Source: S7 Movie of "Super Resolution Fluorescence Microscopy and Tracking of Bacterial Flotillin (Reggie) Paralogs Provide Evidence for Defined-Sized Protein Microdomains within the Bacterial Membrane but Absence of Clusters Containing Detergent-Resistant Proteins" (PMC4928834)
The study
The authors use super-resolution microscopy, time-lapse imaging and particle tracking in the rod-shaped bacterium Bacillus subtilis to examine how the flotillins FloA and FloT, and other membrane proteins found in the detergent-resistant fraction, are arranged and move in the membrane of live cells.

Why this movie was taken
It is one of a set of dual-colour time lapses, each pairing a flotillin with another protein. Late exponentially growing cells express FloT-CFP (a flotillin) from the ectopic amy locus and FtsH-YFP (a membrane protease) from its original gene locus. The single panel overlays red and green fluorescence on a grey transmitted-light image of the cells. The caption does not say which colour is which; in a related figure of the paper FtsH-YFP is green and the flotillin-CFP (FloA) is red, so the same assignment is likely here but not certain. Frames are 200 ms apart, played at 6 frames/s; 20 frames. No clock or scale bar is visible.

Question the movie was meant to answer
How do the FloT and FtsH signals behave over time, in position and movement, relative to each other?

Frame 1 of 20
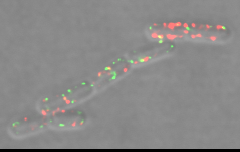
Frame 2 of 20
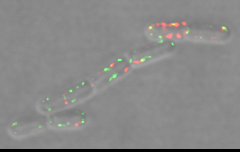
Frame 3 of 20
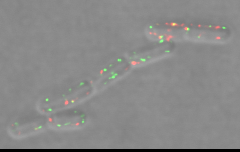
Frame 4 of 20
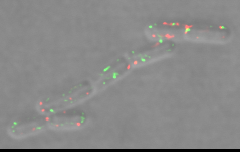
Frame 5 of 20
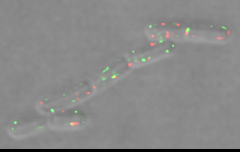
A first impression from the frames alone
FloT keeps returning to one FtsH site in a cell with little FloT. Seen: FloT overlaps or touches FtsH near this flank region in frames 1-2, 5-6, 8, 11, 13-16 and 18-19, with gaps between, while much of the same cell has no FloT. Notes treated the later contact as a single longer episode. The whole-field overlap, equal in same and shifted frames, argues against lasting joint movement but does not exclude a shared fixed region; it could also hide one unusual site. Inference: a local trap for both proteins, repeated weak binding, or chance at a permanently occupied FtsH site.

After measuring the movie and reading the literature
No sign that FtsH sites attract FloT
In one bacterial cell, spots of a flotillin repeatedly touch long-lived patches of a membrane protease within four seconds, but at several different points and no more often than chance predicts once you allow for both proteins occupying the same half of that cell edge.

FloT touches FtsH repeatedly on this flank, but I find no evidence that an FtsH site draws it in. No FtsH depletion or second FloT/FtsH movie exists here, so cause is untested, and a weak trap could be missed.

Seen: overlap in 8 of 20 frames on one flank of one cell, 12 or 6 of 20 at a looser or stricter threshold. FtsH forms two long-lived foci there. FloT peaks lie beside the first, between the two, and on the second. At the most persistent FtsH pixel, FloT is in the adjacent pixels in 0 of 18 frames (3-20); the second focus is visited in 0.28, above its 0.17 control. Frames 13-16 are one stay. 'One site' is therefore too strong.

Is contact more frequent than chance? The answer depends on the stretch compared. Within the 22 px nearest the junction, where both proteins occur, it is not: 26 px of overlap against 27.9 expected, p=0.67, and none of 6 threshold and frame choices is significant. Same-frame overlap is no higher than overlap between different frames. Against the whole flank there is an excess (p=0.036; frames 3-20 p=0.016), because FloT is in the distal half in 0 of 20 frames. That is evidence against pure uniform chance, but the flank was picked after viewing, and over 7 cell perimeters the corrected p is 0.22. None of the other 6 cells shows it.

Does FtsH predict arrivals across this movie? Not detectably: rho 0.18, p=0.24, over 45 windows. In 5-px windows FtsH-rich stretches receive 1.53 arrivals (n=15) and FtsH-poor 1.18 (n=40), p=0.24; this leans toward FtsH without significance. 4 of 11 lasting FtsH sites beat their local control. Of tracks touching FtsH, 2 of 23 last three frames or more, against 7 of 91 others.

The tests can see positives: FloT-NfeD2 peaks at lag 0, and a simulated trap holding half of visits is found in 73% of runs, a 30% trap in 40%.

The source paper reports 5% overlap, contacts lasting at most a few hundred milliseconds and no joint movement, for this same movie. Single-molecule work reports a near-immobile FtsH fraction, which fits lasting foci. S6 Fig supports red as FloT, but Fig 7 has FtsH faster than FloT, while green looks more persistent here; if colours were swapped, the visitor would be FtsH, with overlap results unchanged.

Conclusion: ordinary encounters, probably in a stretch both happen to occupy; site attraction unsupported, weak attraction not excluded.

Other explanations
1. A shared permissive half of the flank, without binding. For: 0 of 20 frames with red beyond 22 px; whole-flank p=0.016-0.036. Against: chosen after viewing; 0 of the 6 other cells shows it (p 0.36-0.86 at threshold 40); corrected p=0.22. About 12% as a real, lasting property rather than chance placement of a few foci.
2. Local trap or repeated weak binding. For: 4-frame stay in 13-16; second focus 0.28 against 0.17. Against: no lag-0 peak; no shift excess within the shared stretch; 0 of 18 frames at the most persistent pixel; green-touching tracks last 1.43 frames (n=23) against 1.35 (n=91), with 2 of 23 and 7 of 91 reaching 3 frames. About 8%; weak traps are poorly excluded.
3. Display, threshold or bleed artefact. Contributes to dim contacts (5, 6, 8, 11, 17); as a full explanation about 2%.
4. A division site. No septum is visible at this flank. At the top-pair septum (187,29) FloT is present in 0.61 of frames against 0.29 control, which fits the paper's statement on division sites.
5. Colours swapped. S6A,B Fig shows FloT red and FtsH green, but in Fig 7 FtsH diffuses faster than FloT, whereas here green foci look the more persistent. Overlap and shift tests are unaffected; 'who visits whom' would reverse.

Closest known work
- PMC4928834 (opened; nearest): same movie; brief, independent contacts. Left as new: only a per-site test that finds no attraction, and a selected, uncorrected hint of a shared half-flank in 1 of 7 cells.
- PMC6120080 (opened): single-molecule FtsH has a near-immobile fraction (47-59% of tracks). Fits lasting FtsH foci; no FloT pairing seen in the passages.
- PMC4409396 (opened): FtsH among proteins interacting with both flotillins; colocalisation shown for other pairs. No FloT/FtsH dynamics in the passages read.
- PMC7360373 (opened): cites the source as transient or no colocalisation; membrane-fluidity model.
- PMC3551649 (opened): dynamic FloT assemblies, often at septa; no FtsH found in the passages.
- PMC3988463 (Yepes 2012, FloT and FtsH): not in the open collection, unread.

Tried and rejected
- Whole-flank shift (p=0.016-0.036) not taken as proof: flank picked after viewing; perimeter result does not survive correction over 7 cells (0.22).
- Site-versus-nearby-membrane test: the control pool uses pixels lit at least once, which can inflate its visit rate; so it was repeated with unselected 5-px windows, which point weakly the other way, not significantly.
- Site scoring in S10 (no valid control pixels) and S8 (no lasting site) failed; S10 used for the lag control only.
- Dwell test: 2 of 23 against 7 of 91 long tracks, uninformative; links of 2-3 px at 200 ms do not prove identity.

